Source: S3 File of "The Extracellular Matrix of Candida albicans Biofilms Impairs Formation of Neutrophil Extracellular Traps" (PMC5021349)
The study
The authors co-culture neutrophils from human donors with the fungus C. albicans, grown as biofilm or as planktonic cells, and examine how the neutrophils respond, including whether they release extracellular traps (NETs, webs of DNA, histones and proteins).

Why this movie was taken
It covers a later period of co-culture than the paper's 0-90 min movies and checks neutrophil viability. The biofilm was grown for about 19 h on the sidewall of a microfluidic channel; it is unlabelled and seen in bright field, in the lower part of the frame, with hyphae extending into the channel. The strain is not stated for this movie (the paper's wild type is SC5314). Neutrophils were pre-stained with Calcein AM (green, live-cell dye). Propidium iodide (red), added after 3 h, stains DNA in cells with leaky membranes and can also stain DNA outside cells. Single panel, bright field plus fluorescence, 37°C, one image every 2 min; printed clock 180 to 288 min. No scale bar.

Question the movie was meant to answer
During this later period, what is the state and behaviour of the neutrophils, and does propidium iodide staining appear, and where?

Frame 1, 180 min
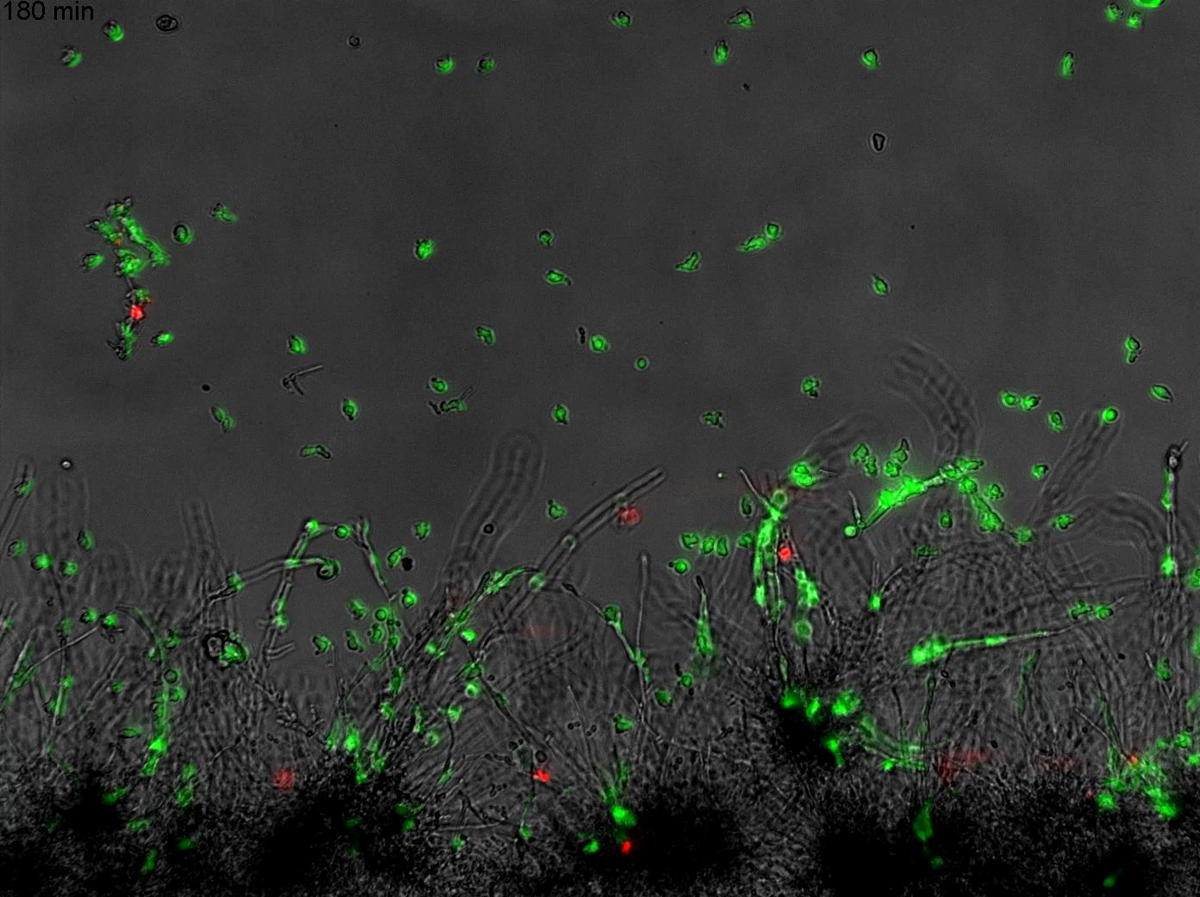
Human neutrophils are confronting a *Candida albicans* biofilm that is too large to ingest: a dense fungal mat on the channel wall sends long hyphae into the medium. Neutrophils generally recognise fungal wall sugars through receptors such as CR3, then engulf yeast or attack larger hyphae with oxidants and granule proteins. They can also release NETs, and in the lytic form of that response the nucleus decondenses and the membrane ruptures. The dyes test for this: Calcein is retained by cells with active esterases and intact membranes, whereas propidium iodide reaches DNA only in leaky cells or outside cells.

At 180 min, most neutrophils still hold Calcein, so their membranes remain intact after three hours. Many are gathered on hyphae, some stretched along the filaments as if spreading over a target they cannot enclose; others lie singly in the open channel, several with elongated or irregular outlines that suggest motility. A separate cluster may surround a detached fungal fragment.

Propidium iodide already marks a few compact, cell-sized spots, among the hyphae and in that cluster, probably dead neutrophils. Fainter, diffuse patches near the mat could be out-of-focus cells, dead fungus or extracellular DNA. No widespread web-like staining is evident. One frame cannot show whether death is progressing.

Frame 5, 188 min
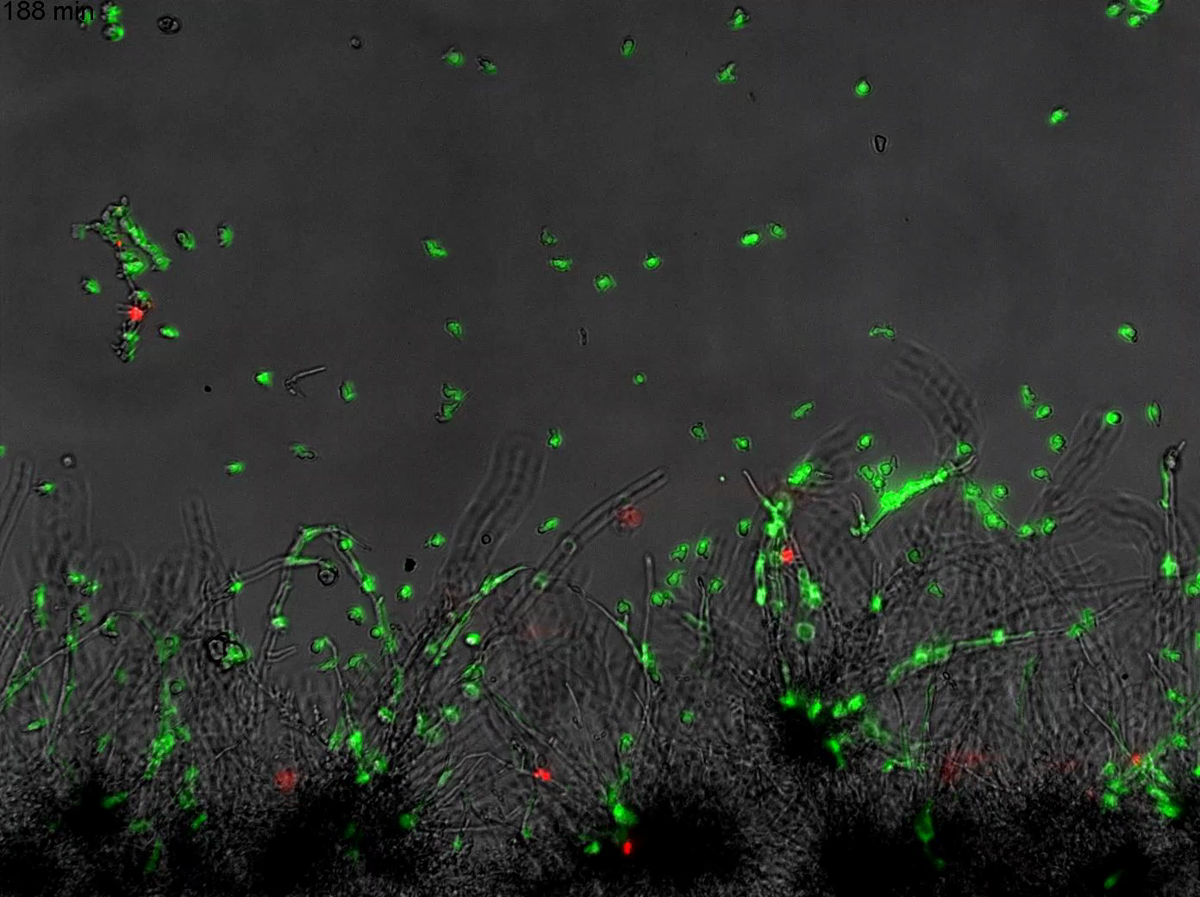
Over these eight minutes, the free neutrophils are crawling, so they still have working actin machinery as well as intact, Calcein-retaining membranes. One in the channel rounds up, becomes lobed and then stretches out while advancing about two cell lengths toward the hyphae. Neighbours take different paths while nearby unlabelled particles barely move, which argues against flow carrying them. The mixed directions do not establish chemotaxis across the population.

Neutrophils engaged with the fungus mostly stay there but remain active. Cells on the angled hypha hold a continuous sheath, with others shifting close beside it, while Calcein-bright bodies redistribute along a long filament deeper in the biofilm. Adhesion, probably through integrins such as CR3, may sustain this spreading on targets too long to engulf.

Propidium iodide marks essentially the same compact sites and diffuse patches, with no clear new permeable cell or expanding web. These are probably earlier deaths, and lysis is not spreading visibly over this interval.

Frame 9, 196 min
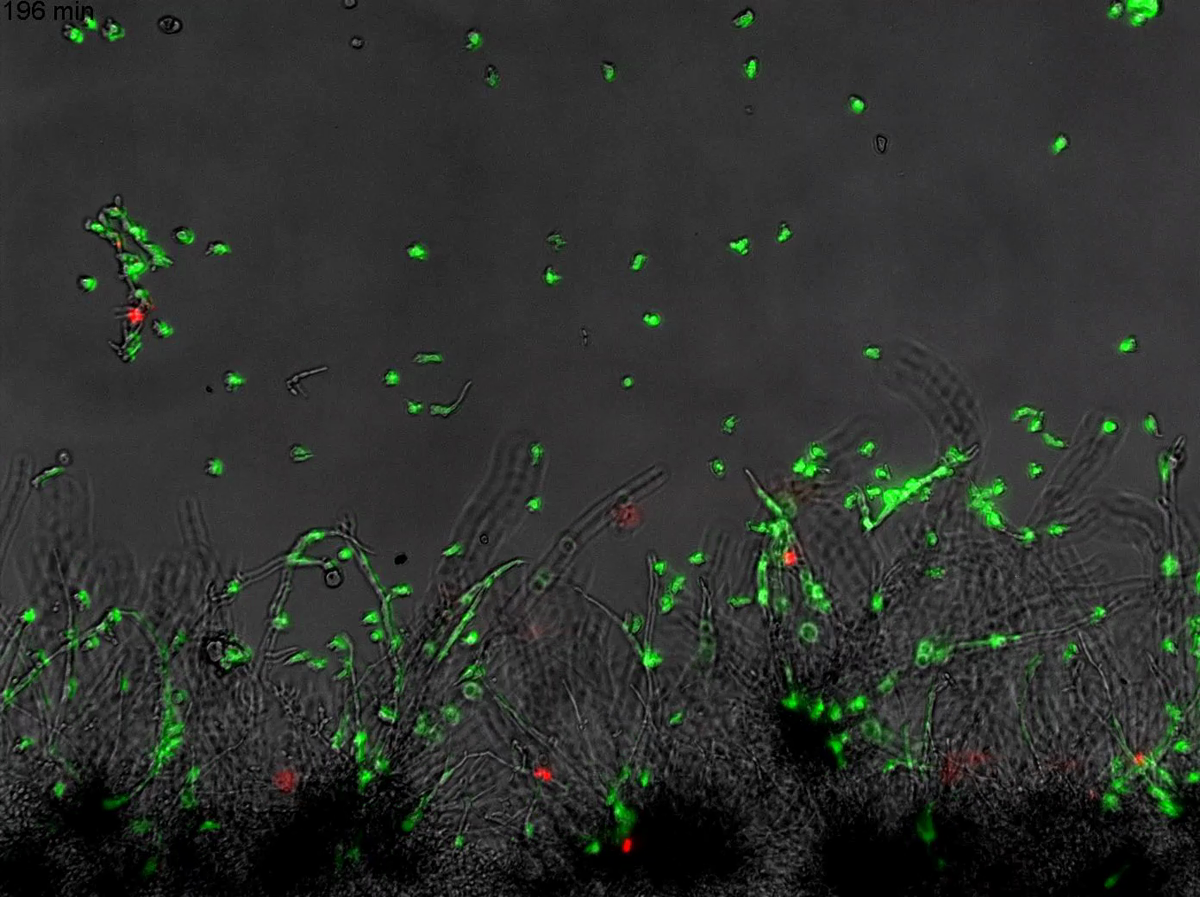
Neutrophils keep joining cells already attached to the fungus. An elongated cell near the biofilm's edge rounds up, shifts shape and, by 196 min, appears to merge with a small group at a hyphal tip, while others close in on the sheathed, angled hypha. Two neighbours nearby wander with little net progress, so not every cell is homing. Local clustering could reflect chemoattractants such as LTB4, which relays swarming in other settings, or simply random crawling followed by adhesion.

In the channel, two Calcein-retaining neutrophils that were pressed together on a loose hyphal fragment at 188 min come apart: by 196 one still lies along the curved filament and the other sits just off its end. These cells have covered the fragment since 180 min, and it shows better now that it is less covered, so this is an older hold partly released, not a new capture. The remaining cell may have engulfed one end; the image cannot separate internal from attached fungus.

Propidium iodide still marks the same compact sites, even beside motile cells. The diffuse patch near the clustered hyphal tip varies without spreading, so neither new neutrophil lysis nor NET expansion is evident.

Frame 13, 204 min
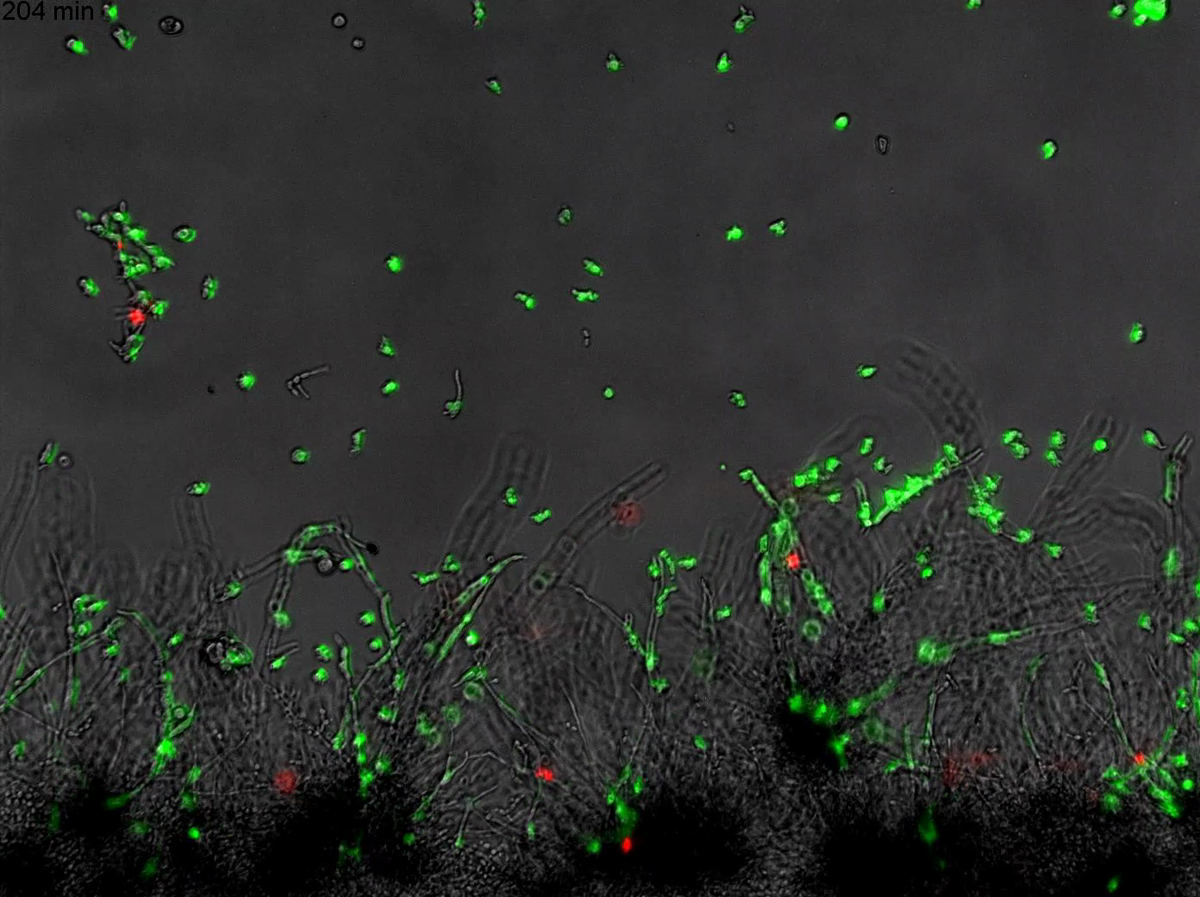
Neutrophils are still sampling new stretches of fungus, so they remain functionally active as well as viable. One crawling cell reaches the exposed tip of a slanted hypha by about 200 min and spreads over it by 204. A tiny Calcein-bright particle beside that tip has rested there since 180 min, before the cell arrived, so the neutrophil passes it without shedding it; it is probably older cell debris. Nearby, loosely grouped cells settle along an upright hypha.

Attachment is not permanent: on the sheathed, angled hypha, cells draw back and expose the tip, which has barely moved, so cell withdrawal explains this better than hyphal growth. Two channel neutrophils also meet and then separate, so contact alone does not commit them to clustering.

The neutrophil holding the loose filament stays at one end as the filament swings upright, supporting firm hold, although whether that end is engulfed remains unclear.

Propidium iodide marks the same sites, with no clear new death or spreading extracellular DNA, even where neutrophils are spreading on hyphae.

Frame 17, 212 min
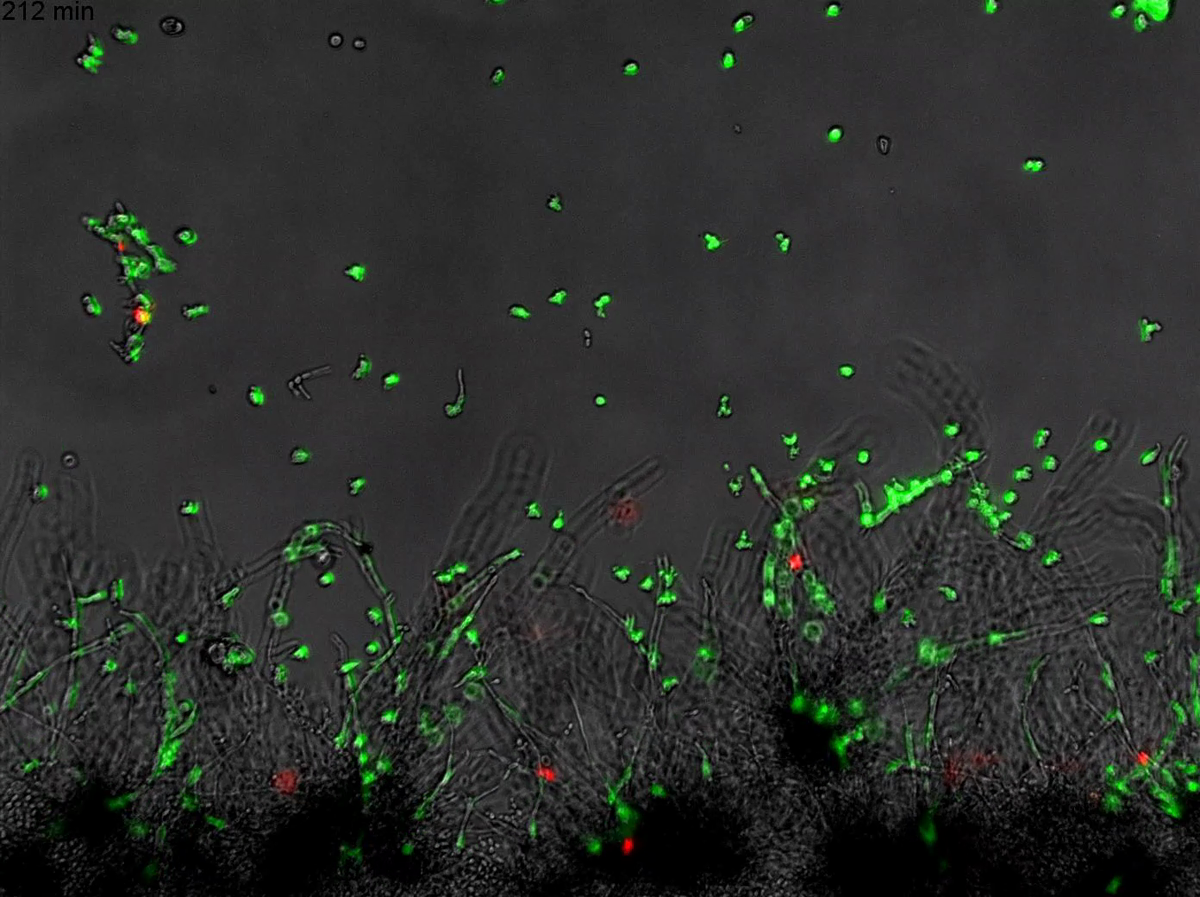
Neutrophils are redistributing over the fungus, with attachment being made and released within minutes. On the upright hypha, cells that had stretched along the shaft round up and leave its tip largely bare by about 208 min, then some regroup on it by 212. The compact group near the slanted hypha also loosens, one of its cells moving back toward the channel. Conversely, cells re-cover the exposed tip of the sheathed, angled hypha. This reversibility suggests continual adhesion turnover and actin remodelling, probably repeated sampling of a target they cannot enclose.

In the cluster on the detached fragment, a Calcein-bright neutrophil beside an existing propidium iodide spot comes to overlap it by 212 min. It has probably crawled over a dead neighbour, or begun engulfing it; a freshly ruptured cell should lose Calcein, and the spot predates the overlap. Elsewhere propidium iodide stays at its earlier sites, so detaching cells are leaving alive, without visible lysis or NET spread.

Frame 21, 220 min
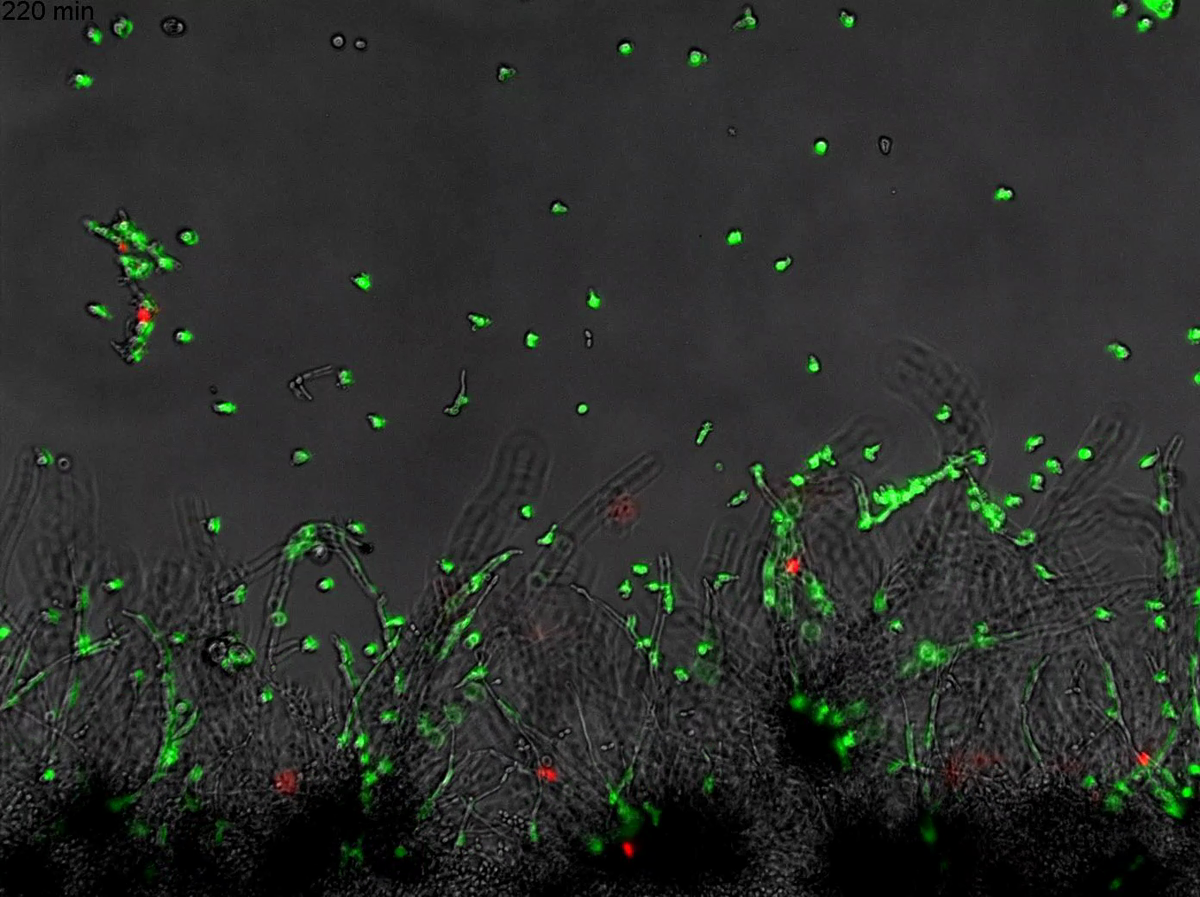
Neutrophils are regrouping on the fungus while their membranes stay intact. The group that had loosened beside the slanted hypha gathers again: a neutrophil from the channel crawls into it by about 218 min and stays. Another channel neutrophil reaches the end of a loose, branched hyphal fragment that had been bare, so cells are still making first contacts after more than 3.5 hours. Elsewhere, cells leave the base of the upright hypha near the edge of the field, while the angled hypha keeps its dense sheath. Local turnover thus coexists with stable coverage.

In the cluster on the detached fragment, the propidium iodide spot no longer overlaps Calcein, while a Calcein-bright cell lies just beside it. This favours a live neutrophil passing over a dead one rather than engulfing it. Loss of Calcein from the overlapping cell cannot be excluded, but the spot has not clearly enlarged.

Propidium iodide otherwise keeps its earlier sites. The faint, streaky patch within the mat could be extracellular DNA or stained hyphae, but it is not spreading.

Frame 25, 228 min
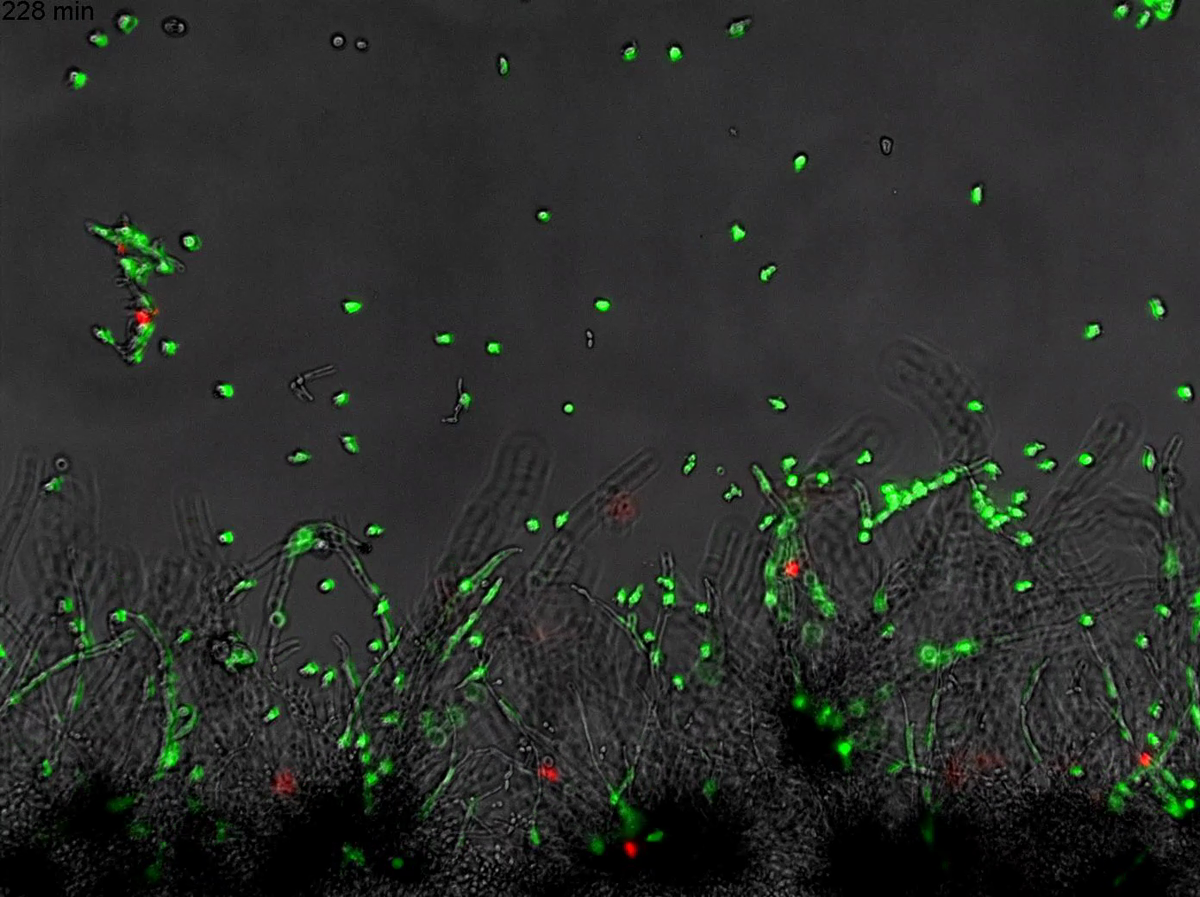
Neutrophils are still making and releasing contacts with the fungus, and the loose fragments now suggest that some holds are reversible adhesion rather than completed engulfment. The cell that had covered one end of the small filament shifts onto its side, uncovering that end, while the neighbouring branched fragment is left bare as its neutrophil crawls away. At the detached cluster, by contrast, a free cell reaches an exposed hyphal end.

Where coverage persists, its form changes: the smooth sheath on the angled hypha becomes lobed and gapped, probably as spread cells contract and round up, while nearby neutrophils join those on the adjoining hypha. The group beside the slanted hypha disperses again. Deeper in, a cell slides along the long filament until it nearly meets its neighbour, so hyphae also serve as tracks.

These cells retain Calcein throughout, and propidium iodide remains at its earlier sites without a spreading web. The rounding is therefore more likely active remodelling than a prelude to lysis, although slow nuclear changes would be invisible here.

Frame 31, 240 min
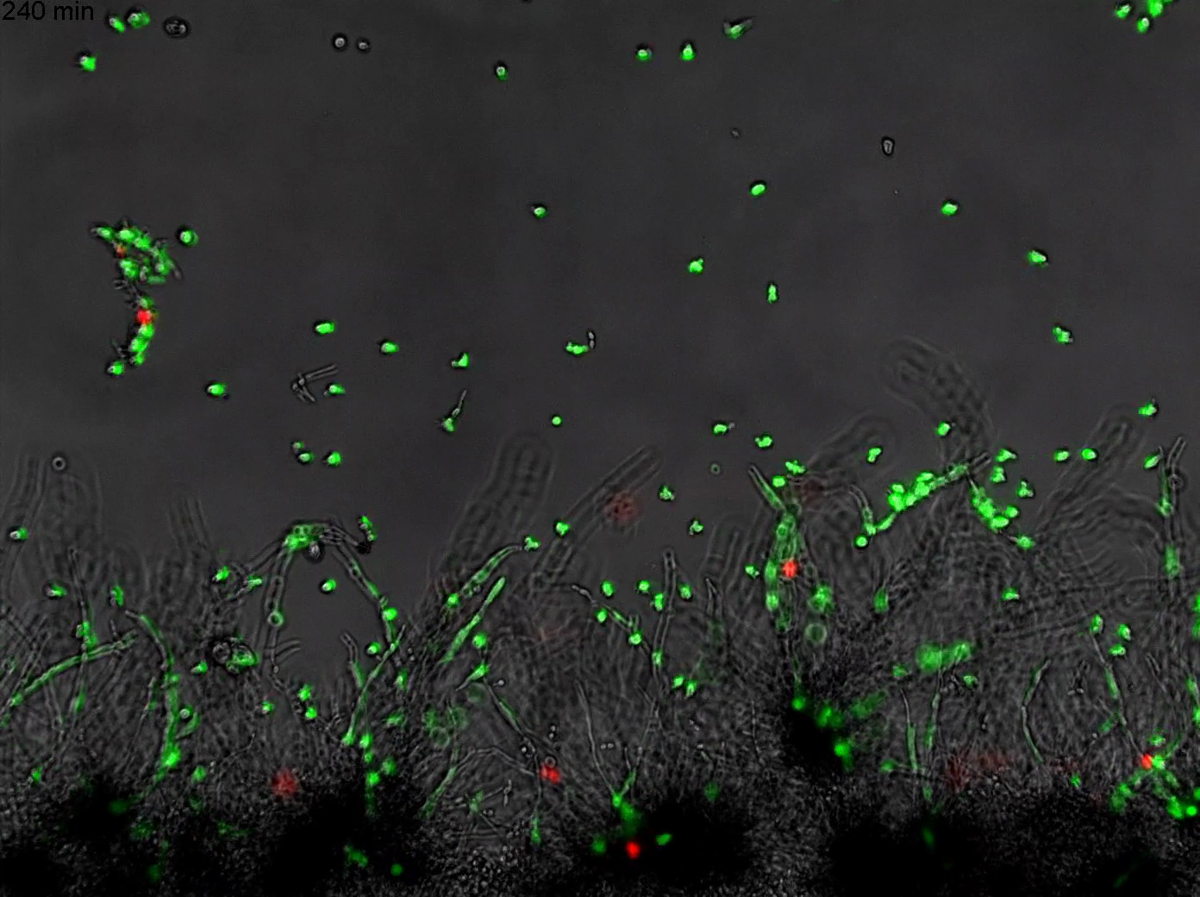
Free neutrophils lean more strongly in one direction, a bias along the mat that has been building since about 200 min. Roughly three quarters of the tracked channel cells now make net progress in that sense and a similar share toward the biofilm, while unlabelled particles, including a yeast-like pair, stay put. A shared chemoattractant, from fungus or engaged neutrophils, could explain this; so could weak flow biasing crawling cells. A small, round Calcein-bright body creeps the same way without changing shape, which leaves room for some passive drift. At least one cell travels far along the channel while moving away from the mat.

One channel neutrophil reaches a small unlabelled body, perhaps yeast, and touches it by 240 min without visibly engulfing it. The cell on the small loose filament returns to the end it had uncovered, further supporting reversible adhesion. At the detached cluster, a nearby neutrophil joins and the hooked, exposed end folds in or becomes covered, perhaps pulled by actin-driven contraction.

The lobed cells on the angled hypha remain Calcein-bright 12 minutes on, against imminent lysis. Propidium iodide keeps its earlier sites, with no clear new death or spreading web at four hours.

